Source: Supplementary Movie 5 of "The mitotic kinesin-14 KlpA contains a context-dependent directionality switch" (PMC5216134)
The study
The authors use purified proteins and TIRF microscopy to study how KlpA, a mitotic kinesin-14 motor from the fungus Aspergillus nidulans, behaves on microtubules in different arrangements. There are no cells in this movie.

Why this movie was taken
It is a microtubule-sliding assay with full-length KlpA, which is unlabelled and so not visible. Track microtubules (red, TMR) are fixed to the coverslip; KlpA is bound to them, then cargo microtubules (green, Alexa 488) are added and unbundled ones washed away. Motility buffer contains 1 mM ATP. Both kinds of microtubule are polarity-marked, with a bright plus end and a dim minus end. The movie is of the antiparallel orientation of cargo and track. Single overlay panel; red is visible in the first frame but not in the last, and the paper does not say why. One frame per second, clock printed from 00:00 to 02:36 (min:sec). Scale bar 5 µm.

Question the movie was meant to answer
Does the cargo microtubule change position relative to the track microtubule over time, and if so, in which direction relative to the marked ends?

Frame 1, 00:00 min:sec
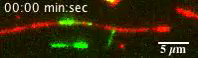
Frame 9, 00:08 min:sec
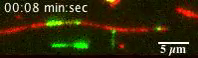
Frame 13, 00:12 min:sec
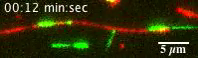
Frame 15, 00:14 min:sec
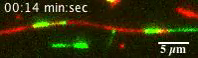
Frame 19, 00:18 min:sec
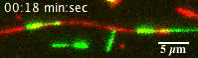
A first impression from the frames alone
KlpA slides antiparallel cargos at about 0.3 µm/s whatever the overlap, and keeps going once overlap stops growing. Seen: the first cargo (about 5 µm overlap) and the second cargo (overlap growing from about 3 to 15 µm) both move at roughly 0.3–0.35 µm/s outside the first cargo's stalls. The second cargo then crosses nearly 28 µm of track with no overlap left to gain. Established: a passive drive from gaining crosslinks should stop once overlap is complete, and some tail-slipping kinesin-14 systems slide more slowly than their motors step. Inference: ATP-driven stepping sets the speed, and KlpA tails may slip little under this low load. Motor density is unseen, and there are only two cargos on one track.

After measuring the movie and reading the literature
One microtubule slides steadily as its overlap grows
In this movie a fungal motor protein slid one microtubule along another at about 0.3 micrometres per second with no detectable speed-up while their overlap grew from 3 to 15 micrometres, close to the speed the same motor gives microtubules on glass; a large rise is excluded, a small one is not.

What cannot be tested here comes first. The movie has no visible KlpA, and there is no sliding run without ATP and no titration, so the drive and the number of motors are inferred. Growing overlap was seen in one cargo only.

A mitotic kinesin-14 crosslinks two microtubules, heads on one and tails on the other. If overlap itself supplied force, or if speed rose with motor number, a growing overlap should change the speed. I followed both ends of both cargos along the curved track. Cargo 1 (5.7 µm) moves at about 0.31 µm/s including two stalls; cargo 2 (15 µm) at 0.31. As cargo 2's overlap grew from 3 to 15 µm, successive bins gave 0.35, 0.27, 0.30 and 0.34 µm/s, with no significant slope. Simulations with the real noise show that proportional speed or a 50% rise would have been seen, while a 25% rise could be missed. Stuck objects move 1-2 pixels, so drift is not the cause. The first reader's 28 µm without overlap gain must shrink to 12 µm, because the leading end then leaves the frame.

A second track agrees in part. In Movie 9 the cargo slides at 0.24-0.27 µm/s for 48 s while GFP per length in the overlap halves, though bleaching may explain some of that; it then slows to 0.14 for 10 s, unexplained. A parallel pair does not move. Directional stepping, not overlap gain, is the best account.

Sliding is 80-107% of mean gliding speed, 309 nm/s, in 3 of 3 cargos. In the fly motor Ncd, slipping tails cut 269 nm/s gliding to 57 nm/s sliding. KlpA shows no such loss, but this does not prove firm tails. In Movie 9, GFP features in the overlap move at about half the cargo speed, unlike simulated motors fixed to either microtubule. The signal is weak and from one pair. Salt also differs, 25 against 75 mM KCl.

The source paper shows this cargo as stills (Supplementary Fig. 4c) and another as a kymograph (Fig. 4b), but I found no sliding speed or overlap analysis. Independence of sliding speed from microtubule length is published for Ncd; PRC1-Kif4A does the opposite. This is a new case of a known kind. Worth following is whether KlpA really slides as fast as it glides, in many pairs, with labelled motors and matched salt.

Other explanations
1) Passive gain of overlap or crosslinks: under 3%. Motion goes on at constant overlap; the parallel pair with an overhanging cargo end stays still.
2) Flow or drift: under 2%. Landmarks move 1-2 px; cargo follows the curved track.
3) KlpA on the glass gliding the cargo: about 4%. Same polarity and speed expected, but the lone microtubule is static and cargo stays on the track.
4) A modest rise with overlap (25% or less from 3 to 15 µm): about 20%, not excluded.
5) Only a fixed-size set of motors working, such as at the leading end: about 10%, untestable here; Movie 9 shows GFP throughout the overlap.

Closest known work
Nearest: PMC5992172 (opened), Drosophila Ncd: antiparallel sliding speed is independent of microtubule length and so of motor number (same). Differs: Ncd slides at 57 nm/s against 269 gliding, blamed on tail slip; KlpA slides near its gliding speed. Buffers differ (Ncd 75 mM KCl; KlpA BRB50 + 25 mM KCl).
PMC7244531 (opened), Ncd: speed not correlated with transport microtubule length, but it falls with motor density.
PMC6200392 (opened), PRC1-Kif4A: sliding speed scales with initial overlap, the contrast case.
PMC11055046 (opened): models KlpA gliding; no sliding speed against overlap in passages read.
Braun 2017 Nat Chem Biol, on overlap length and kinesin-14 sliding: seen only as a citation, not found by search, not opened; it could narrow the novelty further.
Left as new: for KlpA, one growing-overlap cargo at steady speed, and three cargos sliding at about 80-107% of mean gliding speed.

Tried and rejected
Drift, flow and glass gliding. Speed rising with overlap: none detected, but power covers only large rises. Late speed-up of cargo 2: not tied to overlap (leading end off-screen) or to track position (leading end did 0.286 on the same stretch). Movie 9 GFP as proof of firm tails: went the other way. A first correlation run crashed and was replaced. GFP decline in Movie 9 as a clean motor-number test: confounded by bleaching.

